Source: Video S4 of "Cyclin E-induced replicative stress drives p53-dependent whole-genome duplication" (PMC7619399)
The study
The authors raise cyclin E1 levels in cultured human cells with a doxycycline-inducible gene, or add a DNA polymerase inhibitor, and follow single cells through the cell cycle, comparing cells with and without the tumour suppressor p53.

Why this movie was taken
Videos S3 and S4 go together and compare p53-positive and p53-knockout hTERT-RPE1 cells (immortalised retinal epithelium) with inducible cyclin E1. The caption does not say which is which; this one is most likely the p53 knockout with doxycycline. FUCCI(CA)2 reporters are merged with phase contrast: mCherry-Cdt1 fragment (red) and mVenus-geminin fragment (green). Red nuclei are scored as G1, green as S, yellow (both) as G2. Wide-field, 20x objective, one image every 20 min. The printed clock (h:min:s) reads 24:00:00 in the first frame and 95:40:00 in the last. The file may hold two sequences played one after the other, perhaps without and with doxycycline; this is unsure. A scale bar is at lower right.

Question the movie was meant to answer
How do these cells progress through the cell cycle over several days, and what happens to individual cells and their nuclei?

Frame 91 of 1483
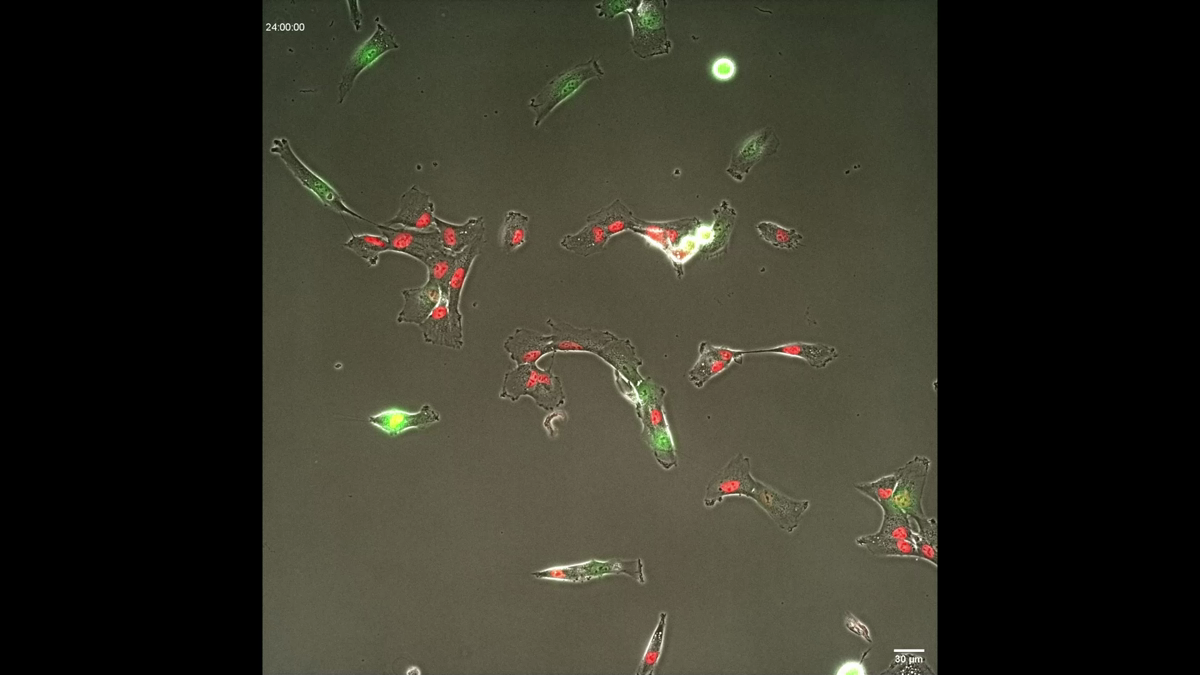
These are hTERT-RPE1 cells, immortalised retinal epithelial cells that crawl and divide when sparse, and their FUCCI(CA)2 reporters turn protein destruction into a readout of cell-cycle phase. The ubiquitin ligase CRL4-Cdt2 destroys the Cdt1 fragment during DNA replication, while APC/C destroys the geminin fragment from late mitosis through G1. Cdt1 alone therefore marks G1, geminin alone S, and both G2. Cyclin E1 activates CDK2 to start S phase; in other work, its excess causes replication stress, to which p53 can respond by inducing p21 and restraining CDKs. The experiment probes whether stressed cells still divide, arrest, or leave G2 without mitosis. The opening title card names this first population as p53-knockout RPE1 and mentions no doxycycline, so it is most likely the uninduced culture.

At 24 h the population is sparse and unsynchronised. Most nuclei, especially in the small clusters, hold only Cdt1, so G1 predominates. Several spread or elongated cells hold mainly geminin, consistent with S phase, and one bright, spindle-shaped cell has both, as in G2. Rounded, bright geminin-positive cells may be mitotic or dying; one frame cannot decide. One flat cell contains clustered Cdt1-positive nuclear lobes, suggesting an earlier faulty division, though that event was not seen.

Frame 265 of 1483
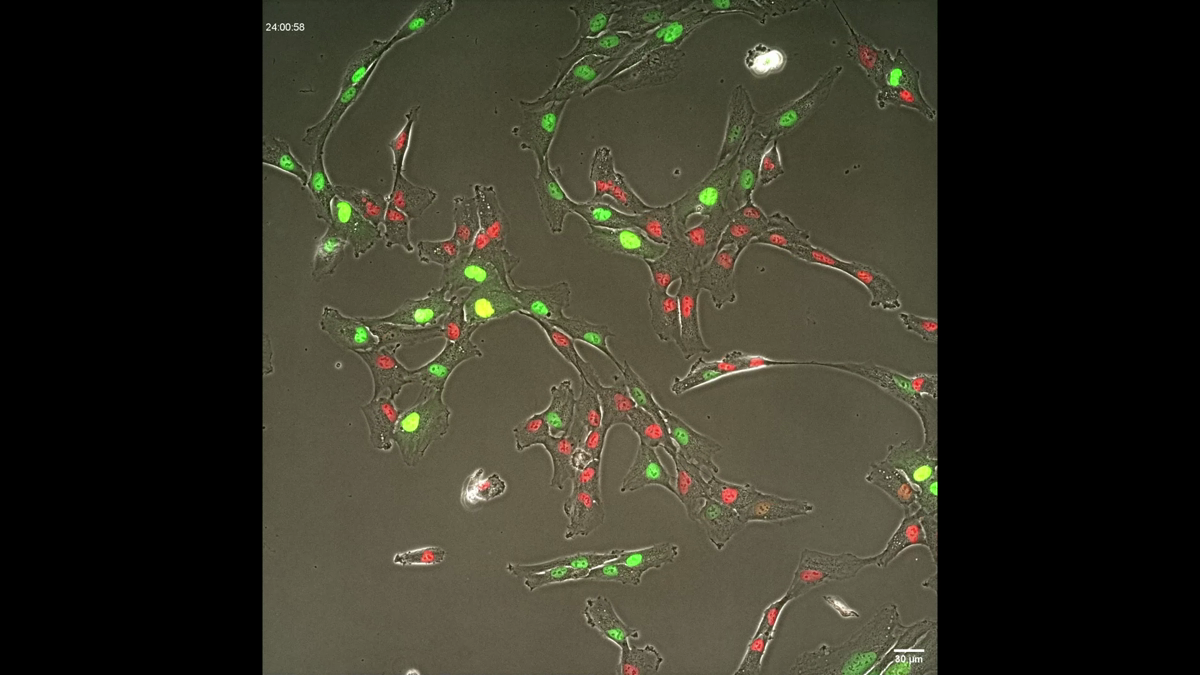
The cells are cycling productively: a G1-rich population entered S phase, divided and began another round. The printed clock advances only 58 s, far too little for this; it probably counts one second per 20-min image, making the interval about 19 h. Early on, CRL4-Cdt2 clears the Cdt1 fragment as replication starts while geminin accumulates, so geminin-only S-phase cells dominate midway, at about 60% of nuclei. Paired rounded cells consistent with mitosis follow, then many small Cdt1-positive nuclei, as expected once APC/C removes geminin and daughters enter G1. Cell number has about doubled, helped partly by immigration, and the clusters now form branching chains.

The synchrony is only loose: G1 and S cells are now about equally common as the first daughters begin replicating, while a few large, double-positive nuclei fit G2. A very flat cell near the scale bar, with an oversized nucleus, switched from Cdt1 to geminin near 37 h without visible division, so it probably began replication and may be polyploid. A shrunken, blebbed cell is probably dying. Nothing indicates population-wide arrest, as expected if cyclin E1 is not induced.

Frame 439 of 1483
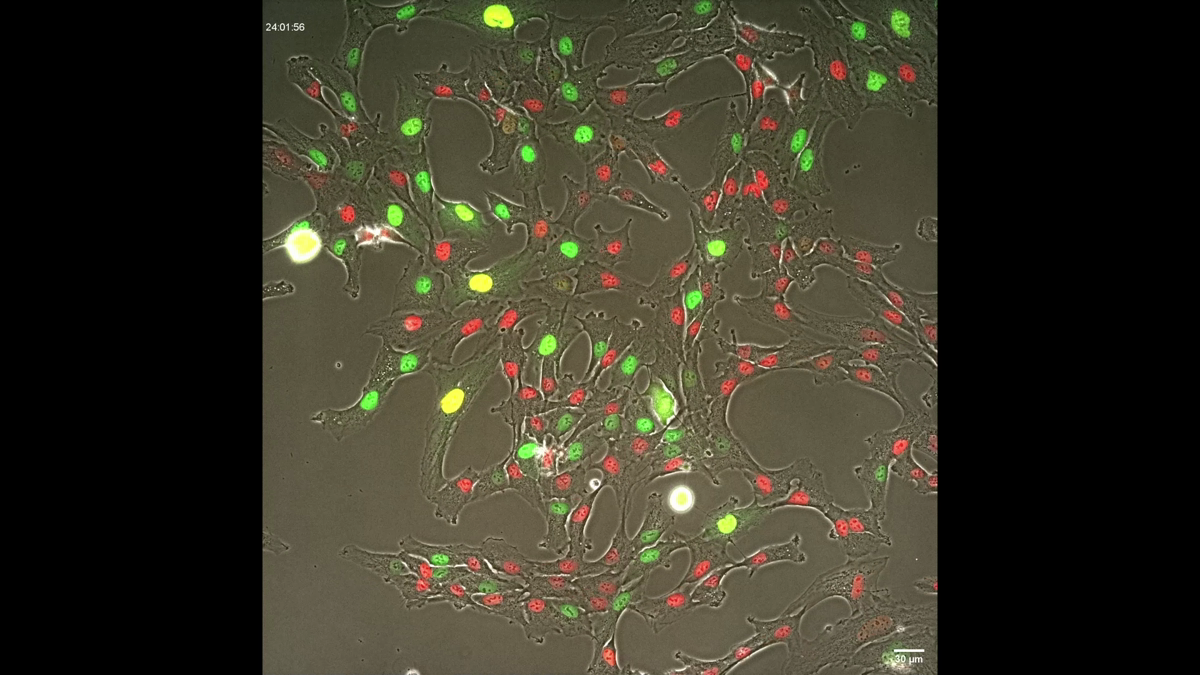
Most cells have completed another round of replication and division in about 19 h, so cell number has clearly risen again and the chains have merged into a network. Loose synchrony persists: geminin-only S-phase cells reach about 60% of nuclei near 50 h, then paired rounded cells divide and leave about 60% of nuclei as small, Cdt1-positive G1 daughters.

A minority lag in G2. The elongated cell at the network's left margin has kept both reporters almost throughout and grown larger while its neighbours divided. Retained geminin shows that APC/C-Cdh1 has not become active, so this cell has neither divided nor slipped into a G1-like state. Checkpoint signalling through Chk1 and Wee1 is probably restraining CDK1; it does not need p53. Delay can end in mitosis: a large double-positive cell at the far left spreads both reporters through its cytoplasm at 62:00, as at nuclear-envelope breakdown, and is round by 62:20.

One Cdt1-positive cell has a multilobed nucleus, suggesting missegregation. The flat cell with the oversized nucleus near the scale bar shows that size need not block division: it rounds at 49:20, splits about an hour later, and leaves two large Cdt1-positive daughters, so any extra DNA was shared out, not simply kept.

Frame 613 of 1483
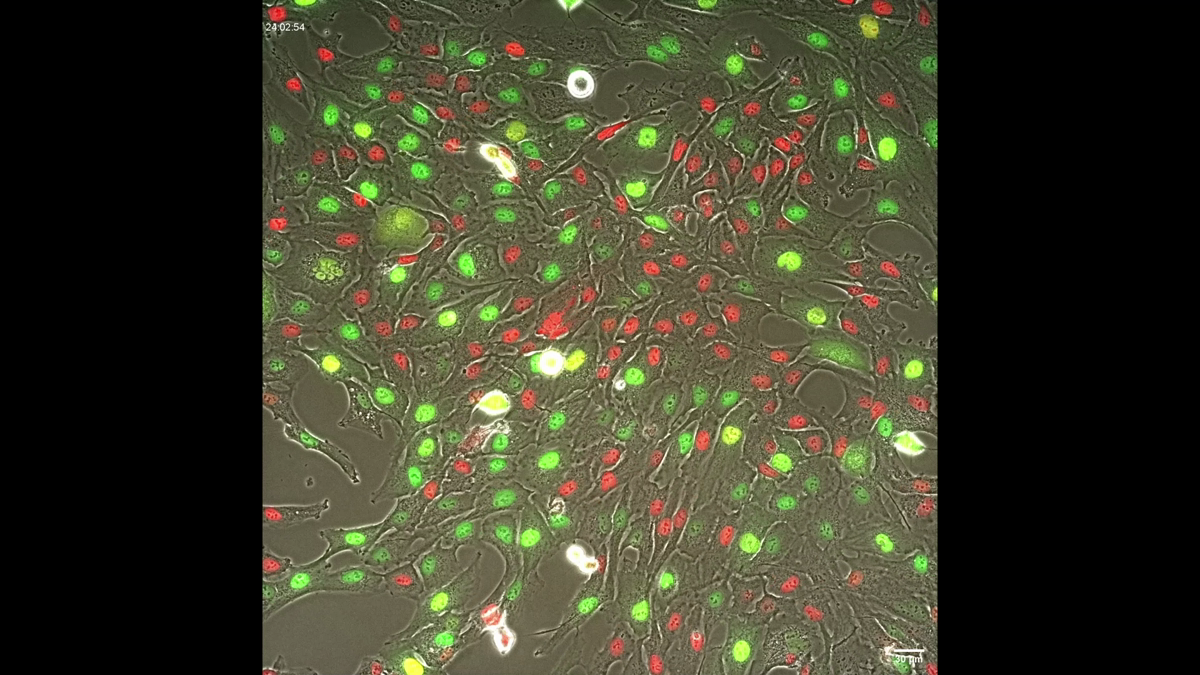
Checkpoint-delayed cells are now reaching mitosis and leaving it with abnormal nuclei, while most neighbours complete another productive round. Over about 19 h geminin-only S-phase cells dominated again, then new Cdt1-positive G1 daughters appeared, bringing the sheet close to confluence. The abundant geminin-positive nuclei argue against widespread contact arrest.

The elongated cell held in G2 spreads its reporters at 70:40 and rounds by about 71 h, stays round for some 4 h, then loses geminin by 75:40 and spreads as an irregular Cdt1-positive mass of many nuclear bodies. APC/C became active without a clean division, by slippage or a failed multipolar one. A double-positive neighbour rounds almost together with it and is still round more than 10 h later, suggesting spindle-checkpoint arrest.

The rounded cell at the far left stays round for about 10 h; by 72:40 a cell with clustered Cdt1-positive lobes appears there, probably after slippage or missegregation. Between about 77 and 81 h those lobes lose Cdt1 and gain geminin, so the cell began S phase. In other work, prolonged mitosis triggers a p53-dependent G1 arrest [PMC11821534], so this re-entry fits the p53 knockout.

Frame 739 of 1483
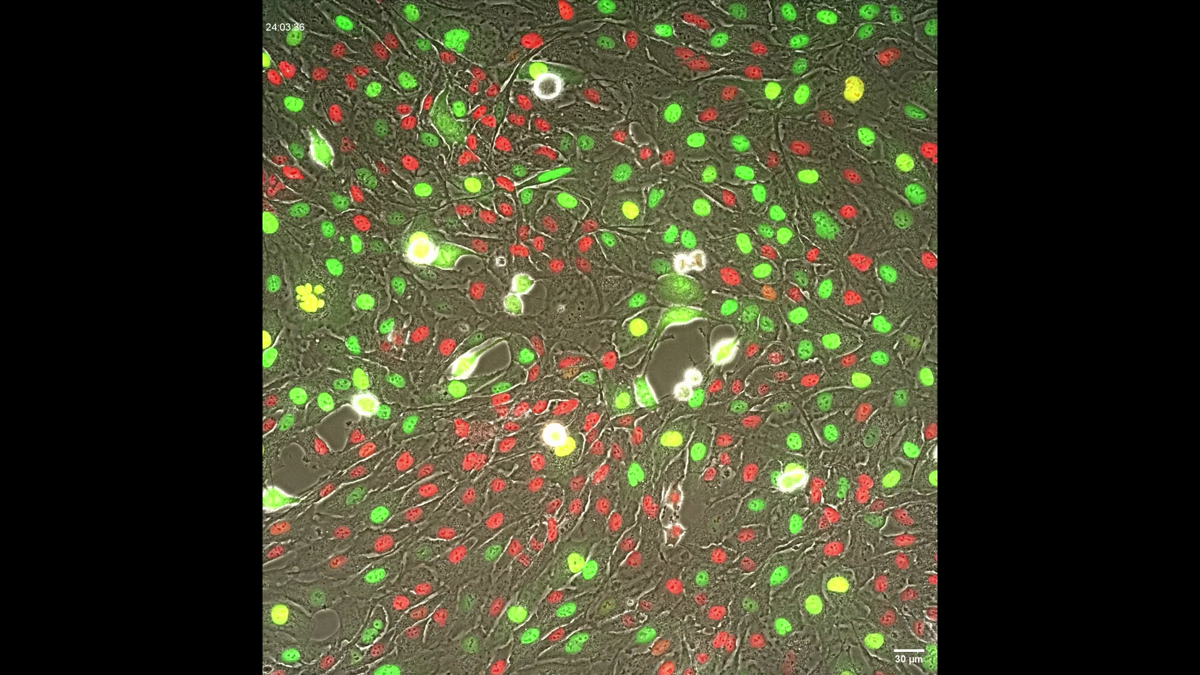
Most cells keep cycling: over about 14 h they complete more divisions and close the sheet almost entirely. Cells entering mitosis lose their compartmentalised reporters, as expected when the nuclear envelope breaks down, and their rounding probably opens the temporary gaps beside them. Paired cells then give Cdt1-positive G1 daughters, now dense in the lower sheet, where crowding may also lengthen G1.

The lobed cell at the far left has moved beyond the S-phase entry noted earlier. Its lobes regain Cdt1 about 5–7 h in while geminin intensifies, so it has probably finished replicating and is held in G2 with extra DNA. A cell near the upper right also stays double-positive for all 14 h.

Not all rounding is quick. One double-positive cell is still round after 7 h, suggesting spindle-checkpoint delay. The central rounded cell has lasted far longer and drifts with its double-positive neighbour, so death or loose attachment now competes with the earlier checkpoint reading. The Cdt1-positive mass faded; its fate is unclear.

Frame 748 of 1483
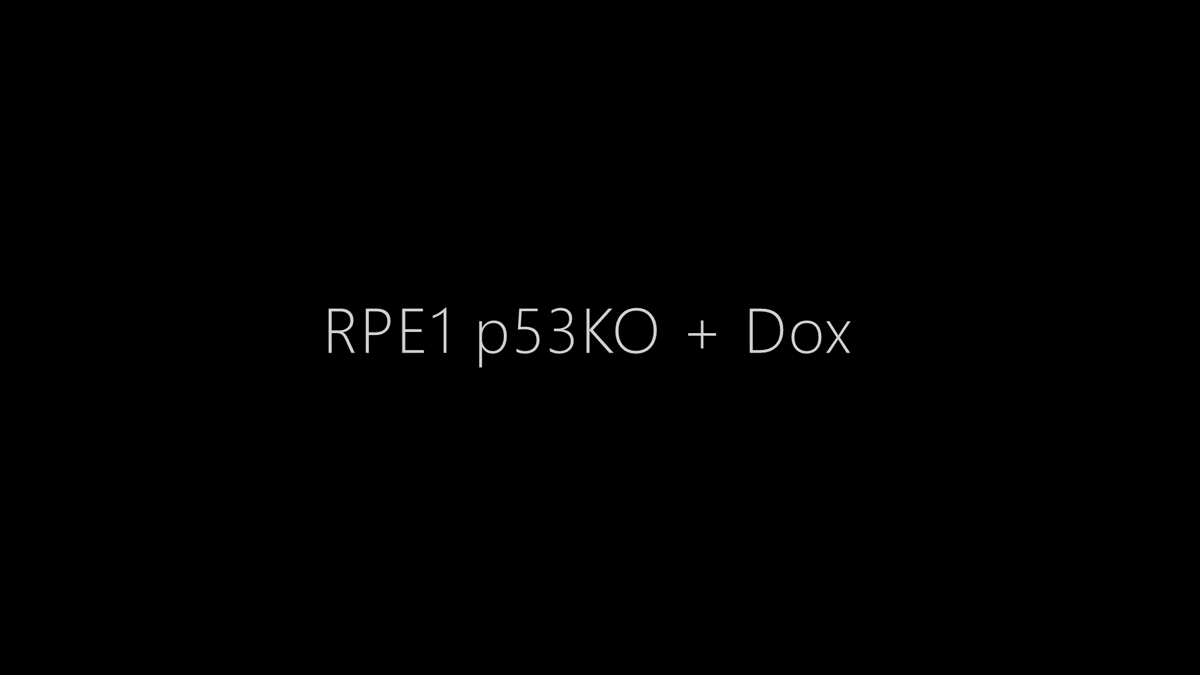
No cells are visible here: the title card names the next population as p53-knockout RPE1 with doxycycline, which should switch on cyclin E1. The card before the first sequence read only p53-knockout RPE1, so the cells watched so far were the knockout without doxycycline.

This sets how the first sequence should be read: the G2 delays, prolonged rounding and lobed nuclei should not be attributed to induced cyclin E1. They more likely show the baseline error rate of cells lacking p53, perhaps with slight promoter leak or imaging stress, in a population that otherwise divided to near confluence.

The useful comparison is therefore frequency. If excess cyclin E1–CDK2 activity causes replication stress, more cells should linger double-positive. The key event would be geminin loss and return to a Cdt1-only state without rounding, followed by S phase: a bypass of mitosis that doubles the genome.

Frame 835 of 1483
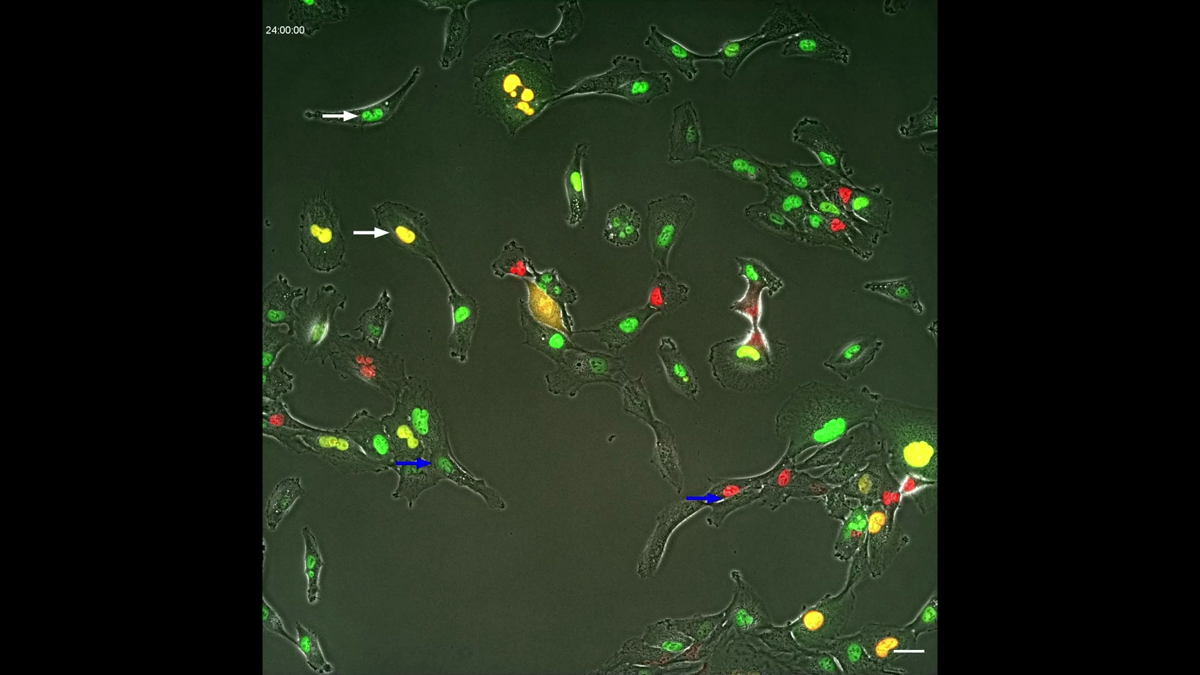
The p53-knockout cells under doxycycline are already skewed toward S and G2 at 24 h. About two-thirds of nuclei hold geminin alone and only about a sixth hold Cdt1 alone, whereas in the uninduced culture more than half began with Cdt1 alone. Excess cyclin E1–CDK2 probably shortens G1, and it may also inhibit APC/C-Cdh1, sparing geminin. Loss of the Cdt1 fragment points to CRL4-Cdt2 acting at replicating DNA, so S phase is probably prolonged by replication stress. Because the first culture cycled in loose synchrony, an offset in timing could also contribute.

Several flat cells have oversized double-positive nuclei, and one in the upper field holds unequal, separate nuclear bodies, so some cells probably gained extra DNA or missegregated chromosomes before filming. Division has not stopped entirely: two bright cells joined by a thin bridge, with diffuse Cdt1 signal, look like late cytokinesis. Arrows mark cells in S, G2 and G1; their fates will show whether geminin is lost with or without mitosis.

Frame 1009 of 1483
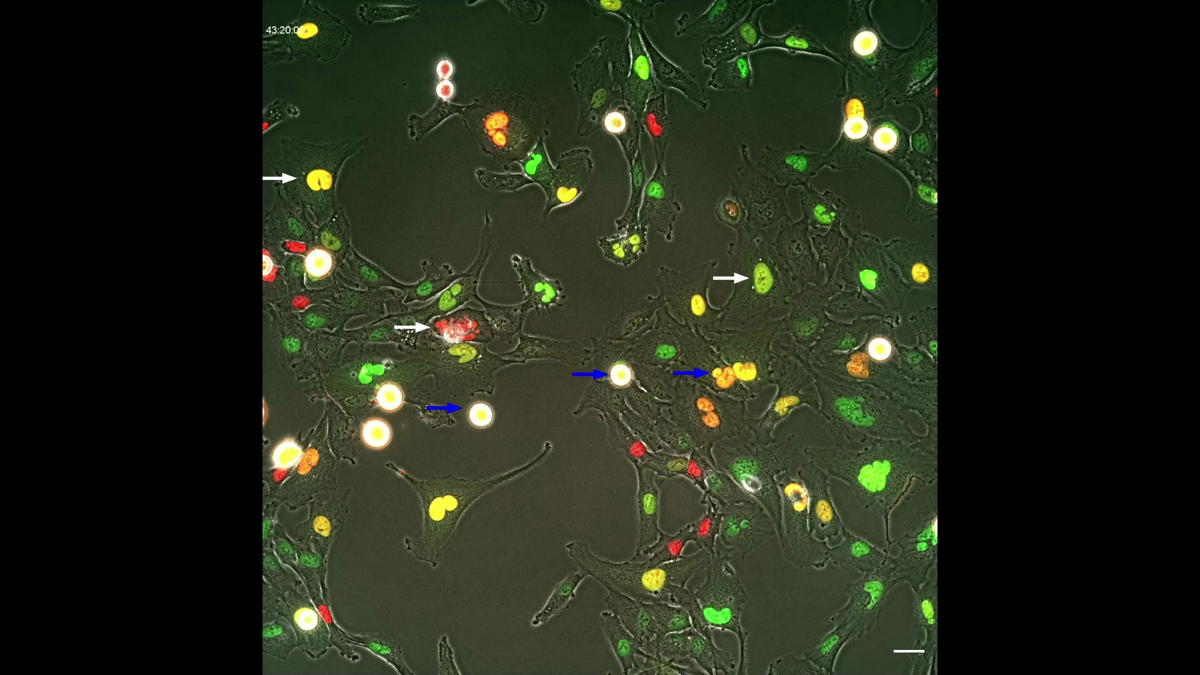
The induced cells leave G2 by entering mitosis, but many then stall there and some exit without dividing cleanly. An arrowed cell already in G2 at 24 h rounded up at about 28:20 and stayed round with both reporters for more than 11 h. It lost geminin by 40:20 and flattened by 43 h with its Cdt1 signal scattered among many small nuclear bodies. The spindle checkpoint probably held it until APC/C activated, by slippage or after missegregation. This is failed mitosis, not the rounding-free bypass I named earlier as the key event.

Timing varies widely. An arrowed S-phase cell regained Cdt1 by about 34 h and rounded by 43 h, while a two-lobed cell beside it kept both reporters for all 19 h. Without p53 to induce p21, delayed cells probably keep CDK activity and geminin until mitosis becomes possible. Rounded double-positive cells have accumulated, though some may be dying. Others still divide: several Cdt1-positive daughter pairs appeared near 40 h.

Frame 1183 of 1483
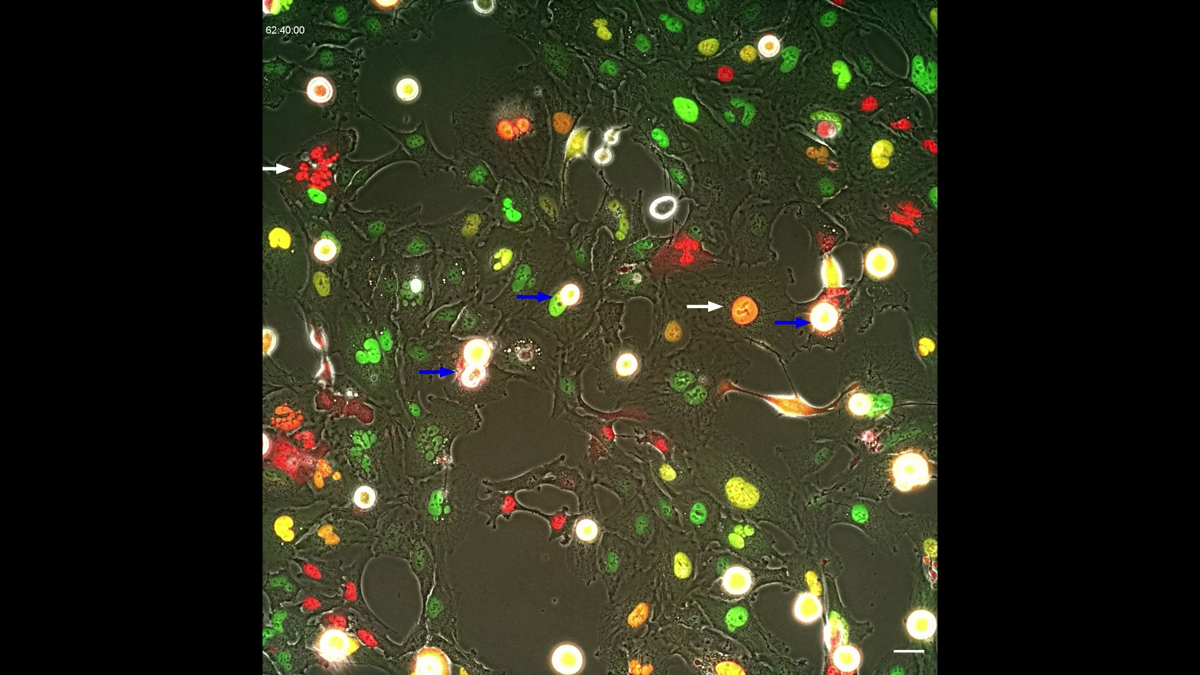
Many induced cells commit to mitosis but cannot complete it, and one already begins another S phase afterwards. The arrowed G2 cell at the left margin kept both reporters until 53:20, was round at 54:00, and stayed so for about 8 h; it then lost geminin by 62:00 and spread with its Cdt1 in many small nuclear bodies. The two-lobed cell went further. It released its reporters at 49:00, stayed round until about 57 h, and lost geminin without dividing. From 58 h its many nuclear bodies held only Cdt1, and by 62:00 only geminin, so it probably re-entered S phase after a G1 of about 4 h.

Not every failed exit survives: the arrowed cell that flattened by 43 h shrank into a granular remnant by about 47 h, probably dying. Two other arrowed cells stay round for all 19 h, fitting spindle-checkpoint arrest. A large S-phase cell at the right regained Cdt1, rounded within about 6 h and has stayed round since.

One arrowed cell has not rounded: its Cdt1 rises relative to geminin in an intact nucleus, consistent with deepening G2 or early geminin loss, making it a candidate for mitotic bypass. Pairs of Cdt1-positive daughters show that others still divide.

